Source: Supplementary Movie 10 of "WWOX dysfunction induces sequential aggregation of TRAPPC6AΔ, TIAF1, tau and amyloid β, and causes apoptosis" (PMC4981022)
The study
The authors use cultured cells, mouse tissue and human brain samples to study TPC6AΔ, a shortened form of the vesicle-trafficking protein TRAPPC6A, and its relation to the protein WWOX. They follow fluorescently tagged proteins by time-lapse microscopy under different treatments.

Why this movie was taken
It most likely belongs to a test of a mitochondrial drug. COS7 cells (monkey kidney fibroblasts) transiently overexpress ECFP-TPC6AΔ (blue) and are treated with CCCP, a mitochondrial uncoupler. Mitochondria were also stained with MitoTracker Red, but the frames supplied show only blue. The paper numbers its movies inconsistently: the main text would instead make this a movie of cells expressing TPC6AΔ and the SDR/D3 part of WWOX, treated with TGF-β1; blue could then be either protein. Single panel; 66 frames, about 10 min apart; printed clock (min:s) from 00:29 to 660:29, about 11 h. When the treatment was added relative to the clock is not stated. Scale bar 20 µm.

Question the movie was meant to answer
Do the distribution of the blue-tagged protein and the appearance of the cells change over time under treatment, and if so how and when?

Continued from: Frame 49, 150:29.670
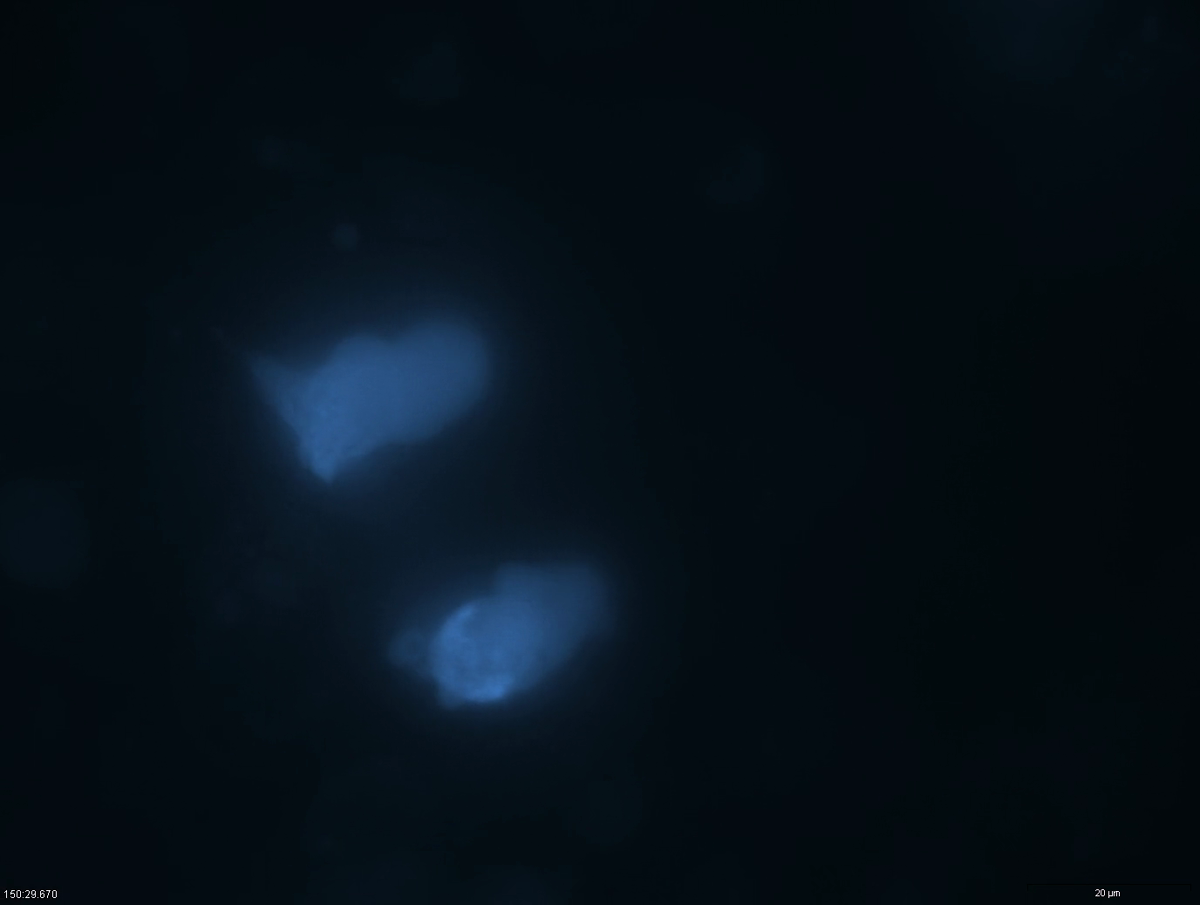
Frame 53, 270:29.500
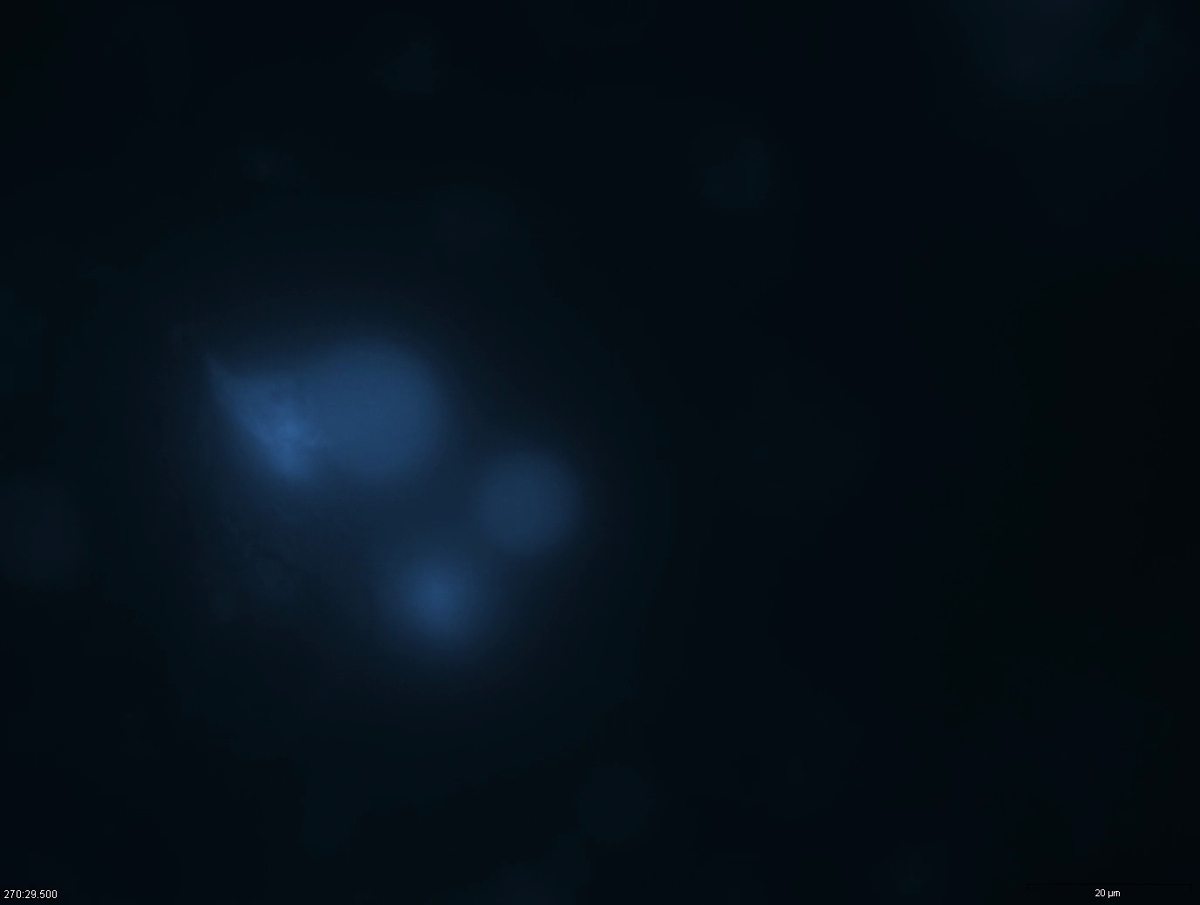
The blebbing cells are now ballooning and breaking into rounded parts, which looks like dying. By 180 min smooth, dim lobes stand clear of both the upper mass and the lower cell. By 210 min the upper mass carries one large sphere where there were two lobes, through merging or overlap, and it persists. Such lasting spheres fit water entry and a cortex too weak to pull blebs back better than the active contraction I favoured earlier. Failing ATP under CCCP could cause this, but late apoptosis or light damage could too.

Tagged protein fills the spheres evenly, so their membranes probably remain largely sealed. The bright, mottled bodies are where the mitochondria have gathered: in the paper's overlay of this field MitoTracker is roughly twice as strong there, relative to the tagged protein, as in the spheres. One small sphere carries a bright speck, perhaps an aggregate or trapped vesicle.

Between 240 and 270 min the lower body abruptly blurs and dims and the small speckled sphere disappears from view. Movement out of focus explains the blur, but the cells' total signal falls by about 8% in this one step while the upper sphere holds steady, so some soluble protein has probably been lost from the lower cell or its sphere. The upper mass keeps its pointed anchor.

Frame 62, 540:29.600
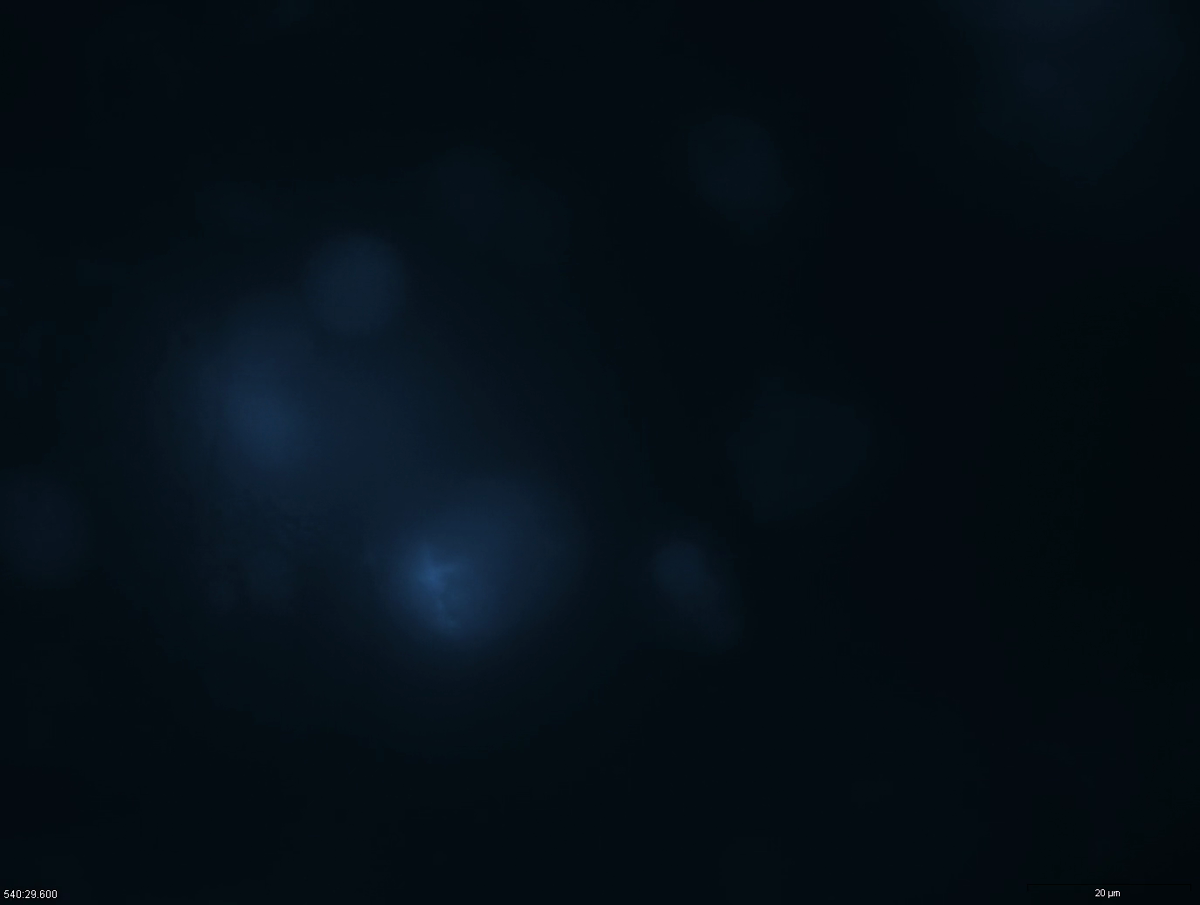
The swollen spheres now lose their soluble protein one after another, which suggests membrane failure and lytic death. The upper mass's sphere and the free one swell and dim between 300 and 360 min, as dilution by water would cause, then both fade sharply by 390 min while the mottled bodies beside them stay crisp. The cells' total signal drops by about a seventh in that step, so defocus is not enough and leakage or rupture is likely. A brighter inclusion seen in the free sphere just before persists as a small shrunken remnant, which drifts away.

The lower body is sharp again by 330 min, so its earlier blur was largely focus, but it returns dimmer and distinctly granular, with bright grains on a weaker diffuse signal. It has probably already lost soluble protein, leaving a retained fraction. In the paper's overlay these grains partly coincide with MitoTracker, so the retained protein lies on or among condensed mitochondria. A dim lobe appears beside this body at 330 min, balloons most between 390 and 450, and still holds protein at 540 min; the grains blur from 420 as they leave focus and show only as streaks.

The upper body fades and its point is lost from view, though here defocus contributes. A small separate sphere that appears above it at 330 min dims only slowly, so it probably remains sealed. Failing ATP and ion pumping under CCCP, secondary necrosis after apoptosis, or light damage could all explain this.

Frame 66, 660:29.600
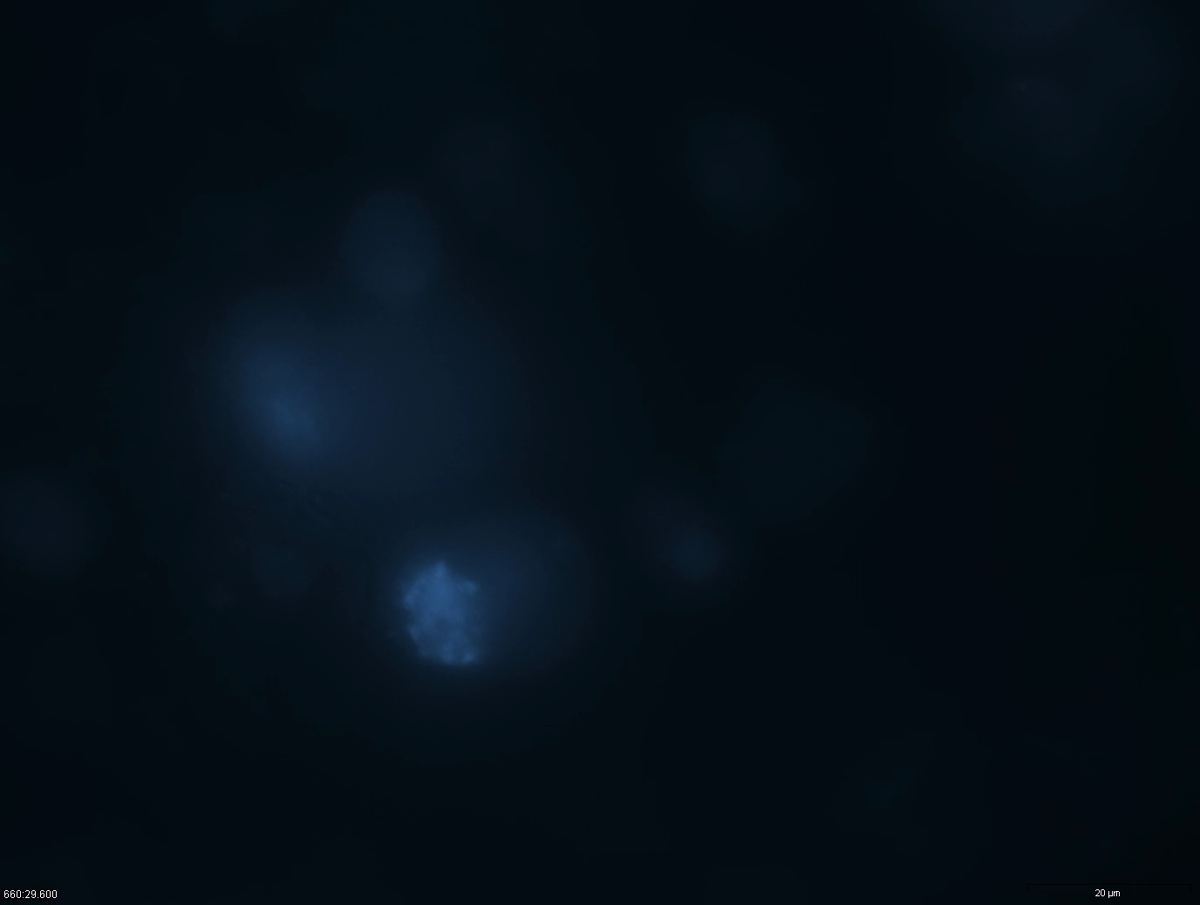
The cells end as swollen ghosts beside condensed remains, with no sign of recovery. The lower body's granular clump comes back into focus by 570 min, knobbly and compact, and then barely changes; the grains were already there at 330–390 min, so this is refocusing rather than new aggregation. Its attached lobe dims slightly further through 660 min while the clump stays sharp and bright. Slow leakage or dilution by swelling would explain that, although defocus or bleaching may add to it.

The retained tagged protein lies with collapsed mitochondria: in the paper's overlay of this field the clump carries MitoTracker, the lobe carries little, and the fine grains of the two labels partly match. Binding, aggregation and simple trapping among crowded organelles all remain possible. The upper body hardly sharpens, beside a broad, faint, probably emptied lobe. A small sphere between the bodies becomes distinct at 630 min and is gone by 660, more likely drifting through focus than newly formed.

The protein thus goes from soluble to locally retained, but only as the cells die. Some neighbours without detectable ECFP have also rounded up while others stay spread, so neither TPC6AΔ nor CCCP can be named as the cause without controls.

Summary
COS7 cells expressing an ECFP fusion, very probably TPC6AΔ, passed from slow contraction through blebbing to apparent lytic death. The clock runs to 420 min and restarts, with roughly 30-min steps to 660 min, so the movie covers about 18 h rather than 11 (first clock = A, second = B). The paper's Movie 11 shows the same field with MitoTracker and is used here for mitochondria and for non-expressing neighbours.

At A0 the cells are spread and the protein is diffuse, slightly stronger over the nuclei. By A150 they have shortened and the lower cell is separating from the upper pair, probably as actomyosin tension overcomes adhesion. The lower cell blebs from about A350–400, and the upper pair blebs vigorously by B30–60. By B180–240, smooth spheres poor in mitochondria stand beside condensed bodies rich in them, suggesting water entry and a weakened cortex. Soluble protein is then lost in steps: probably from the lower cell between B240 and B330, and from two spheres between B360 and B390, suggesting membrane failure. A granular clump, visible from B330, remains at B660 beside a faded lobe. Failing ATP supply under CCCP could drive this, but that is a guess.

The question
Yes, both change, but the movie answers only partly. The cells contract from the first hour (A0–A150), bleb from about A350–420, balloon by B180–240 and appear to lyse from about B240–390. The protein stays mostly diffuse through blebbing, never fills the nucleoli, and is excluded from mitochondria early (A60–240). Its nuclear excess disappears as the cells contract, mainly because the cytoplasm between the nuclei brightens; nuclear signal changes little. Local retention is clear from about B330, in condensed remains that also hold the mitochondria, so it looks more like a consequence of death than an early relocation.

The cause is unresolved: treatment time and drug are uncertain, and there is no untreated control. Neighbours without detectable ECFP give a partial one. Two beside the pair shrink strongly between about A240 and A360, around or before the first blebbing, while others stay spread to the end. The damage is thus not specific to expressing cells, which points to drug, light or culture stress.

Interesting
1. The protein's relation to mitochondria reverses. Its fine pattern is the negative of MitoTracker at A60–240 and partly matches it in the clump at B330–660. TPC6AΔ has been reported to aggregate at mitochondria in connection with apoptosis (PMC4650446), but here organelle collapse could trap any protein. The change is fairly certain; specific binding is not. FRAP, detergent extraction and fractionation, with free ECFP as control, would test it.

2. The nuclei look brighter than cytoplasm at A0 and dimmer than the band between them by A330. Their own signal barely falls, apart from a small, reversible dip in the right one, so export is unlikely and thickening cytoplasm explains most of it. Moderate confidence. Confocal sections with free mCherry as a volume reference would settle this.

3. The lower, initially brighter cell blebs up to about an hour before vigorous blebbing in the upper pair, yet neighbours without detectable ECFP round up as early or earlier. High expression might sensitise cells, but it is not required. Low confidence. Relating expression to bleb onset in many cells, with ECFP-only, vehicle and reduced-light controls, plus caspase or ROCK inhibitors, would test dose dependence and the death pathway.

